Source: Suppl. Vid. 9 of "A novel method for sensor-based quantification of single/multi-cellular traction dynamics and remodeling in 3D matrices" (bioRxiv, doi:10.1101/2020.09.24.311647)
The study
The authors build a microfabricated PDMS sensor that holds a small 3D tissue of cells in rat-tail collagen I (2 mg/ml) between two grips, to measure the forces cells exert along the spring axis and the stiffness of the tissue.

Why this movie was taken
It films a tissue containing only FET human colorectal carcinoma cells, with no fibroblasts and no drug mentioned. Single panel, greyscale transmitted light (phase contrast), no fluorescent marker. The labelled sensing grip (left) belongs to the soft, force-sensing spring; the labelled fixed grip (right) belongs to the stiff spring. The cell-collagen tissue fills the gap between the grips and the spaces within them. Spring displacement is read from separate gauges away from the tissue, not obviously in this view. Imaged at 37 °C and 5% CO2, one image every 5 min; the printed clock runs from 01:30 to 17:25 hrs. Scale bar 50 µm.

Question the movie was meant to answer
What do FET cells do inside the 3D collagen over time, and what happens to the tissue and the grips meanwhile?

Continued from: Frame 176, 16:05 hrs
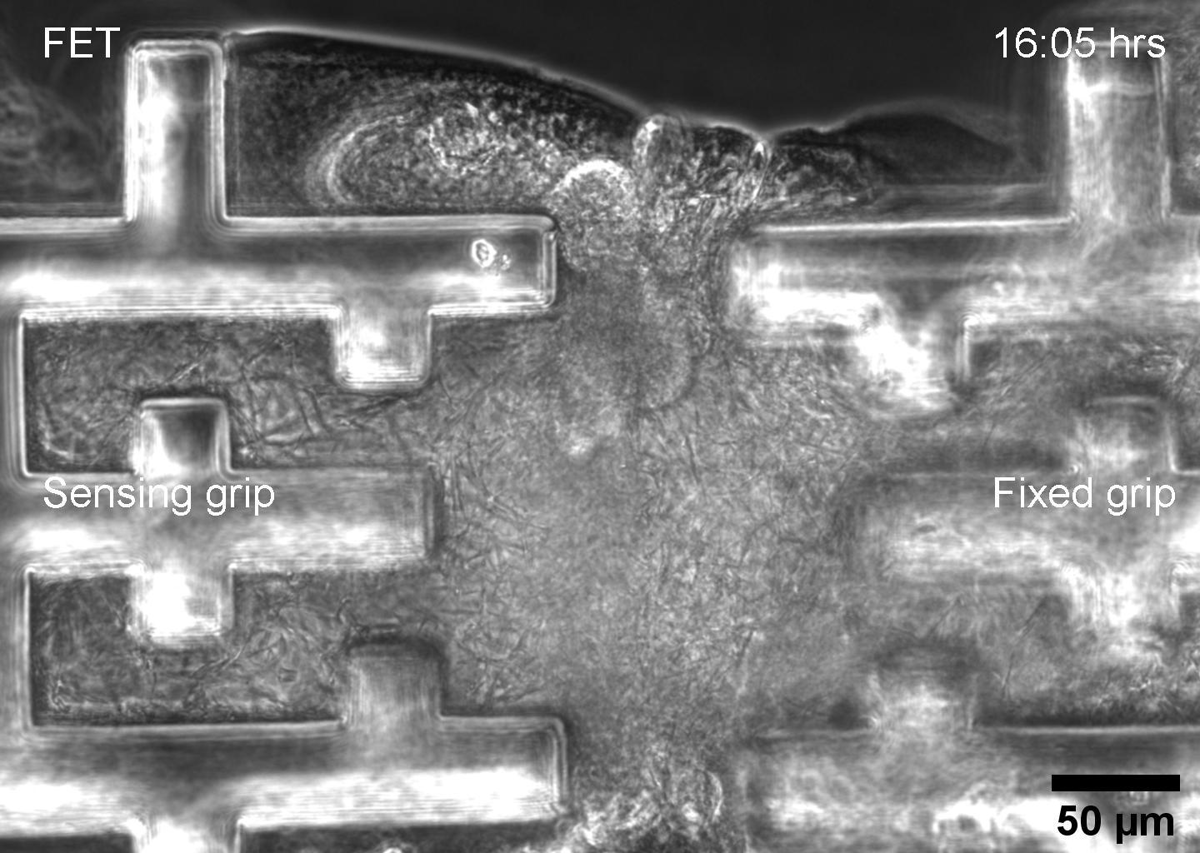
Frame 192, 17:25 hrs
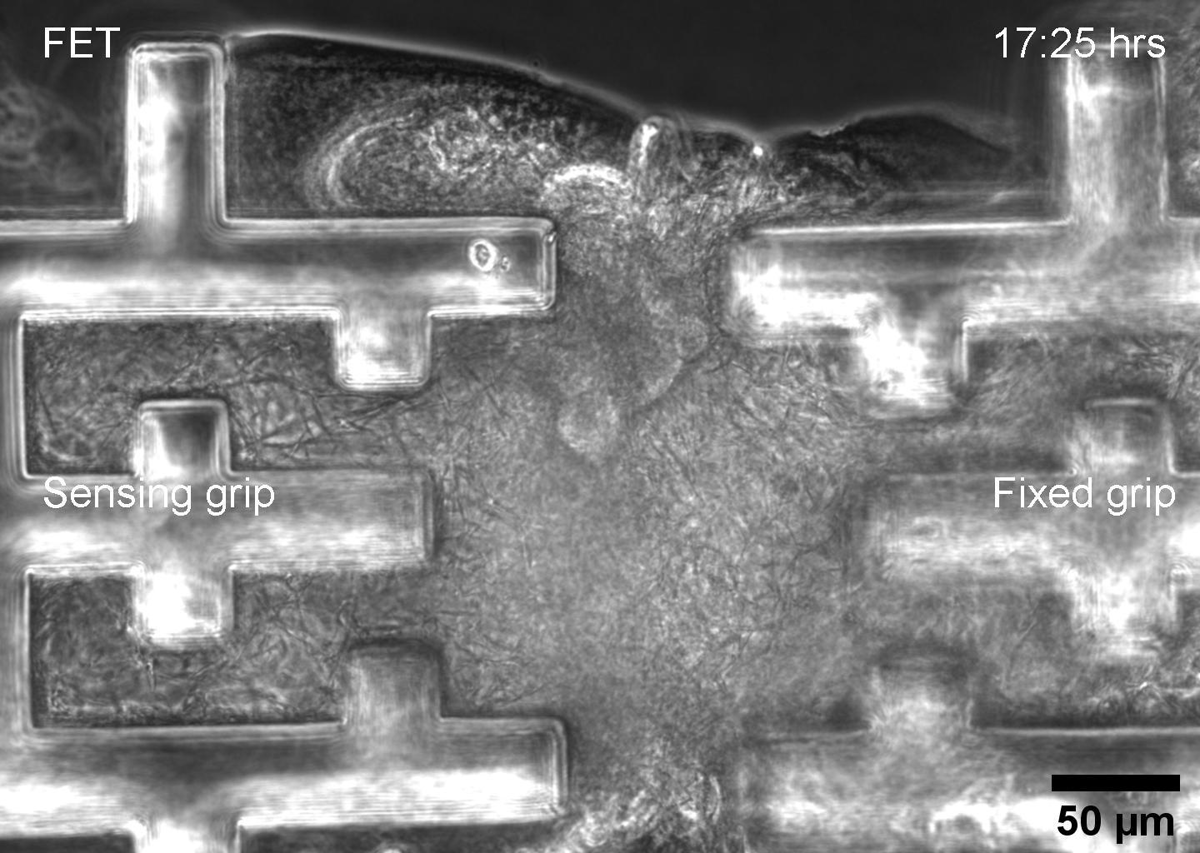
The FET cells in the neck are probably pushing out as a cohesive, multi-lobed group. The bright patch at the lobe's deep edge fills out into a rounded body by about 16:45 and persists, roughly 25 µm across, so it may be one large cell or a small cluster. On the side toward the fixed grip, the lobe first widens; its curved border then becomes a small bud above a straighter, oblique edge. The grip edges stay similarly sharp, making real reshaping likelier than refocusing. My 16:05 picture of one advancing front now looks too simple, since the deep body rounds out more than it advances.

Dark collagen strands become clearer between the bud and the fixed arm, perhaps gathered by traction or crowded by the swelling lobe. At the free edge, the dome beside the sensing arm flattens again, and the finger-like bulge nearer the fixed grip shrinks to a bright point, suggesting retraction or rotation.

The gap between the grips is unchanged: local shape change still adds no visible net contraction.

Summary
FET carcinoma cells grip collagen, and any net pull is passed through the network to the soft sensing grip. From 01:30 onward the tissue shortens slowly while rounded cells stay clustered at the free edge. There they repack over tens of minutes to hours, remaining cohesive and sending out no visible long protrusions.

With the shared stage shifts removed, the gap closes by about 12 µm (10–15 µm, given the defocused fixed arms) from about 87 µm. The pace is uneven: nearly 3 µm in the first hour, about 0.6 µm per hour until 08:40 (roughly 6 µm in all), then faster, about 1.6 µm per hour, from 10:40 to 12:35 (roughly 11 µm). The gap holds from 12:40 to 14:05, and 1–2 µm is added by the end. Until 12:35 the closure is almost entirely the sensing grip's movement. Collagen beside that grip travels with it while the far half moves little or slightly the other way, so most shortening lies in the sensing half.

Collagen fibrils stayed multidirectional, without a grip-to-grip cable. A lobe border in the neck, first seen from about 09:20, reappears by 13:15 in a new focal plane. By 17:25 a probable multi-lobed cell group is distinct there.

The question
The movie answers partly. FET cells mostly stay together, changing shape and packing at the free edge (02:35, 08:40, 17:25). They probably bulge into the neck as smooth, rounded lobes (16:05, 17:25) rather than invading singly. The tissue shortens modestly and slows after 12:40. In the study's companion movies, FET cells with fibroblasts draw the sensing grip in by roughly 30 µm over 23 h, and A549 cancer cells alone by about 6 µm, so the fibroblast-free closure is small but not absent. Cell traction is a likely cause, but gel shrinkage or spring drift cannot be excluded without a cell-free control, and force needs the gauge readings. Unlabelled cells deep in the collagen, and changing focus, leave matrix remodelling and invasion unresolved.

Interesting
1. The neck contains rounded lobes by 17:25, one about 22–25 µm across, with dark strands nearby. They could be collective budding, growth by division, or cells settling. I am moderately confident they are cells, less so that they advance: the deep edge lies several micrometres deeper by 16:05, then mainly rounds out. Nuclear and membrane labels with confocal stacks would tell. Blocking E-cadherin would test cohesion; in another colorectal line it abolishes cell–cell adhesion, while β1 integrin mediates binding to collagen I [PMC1977417].

2. The tissue shortens without visible grip-to-grip fibre alignment, fast at first, again near 11:00–12:35, and slowly afterwards. The first-hour creep could be settling of fresh gel; the later acceleration is harder to explain passively. Many short-range pulls may sum through a diffuse network until the spring balances them. I am fairly confident of the shortening, but not its cause. Cell-free gels, blebbistatin and fibre imaging would separate active tension from passive creep.

3. The mound at the free edge flattens and rounds up repeatedly (about 10:00–10:40, and 14:00–17:25), with little matching grip movement. Cortical tension may fluctuate separately from matrix traction. Confidence is low to moderate because focus varies. Labelled myosin, imaged with gauge readings, would test whether the two are coupled.

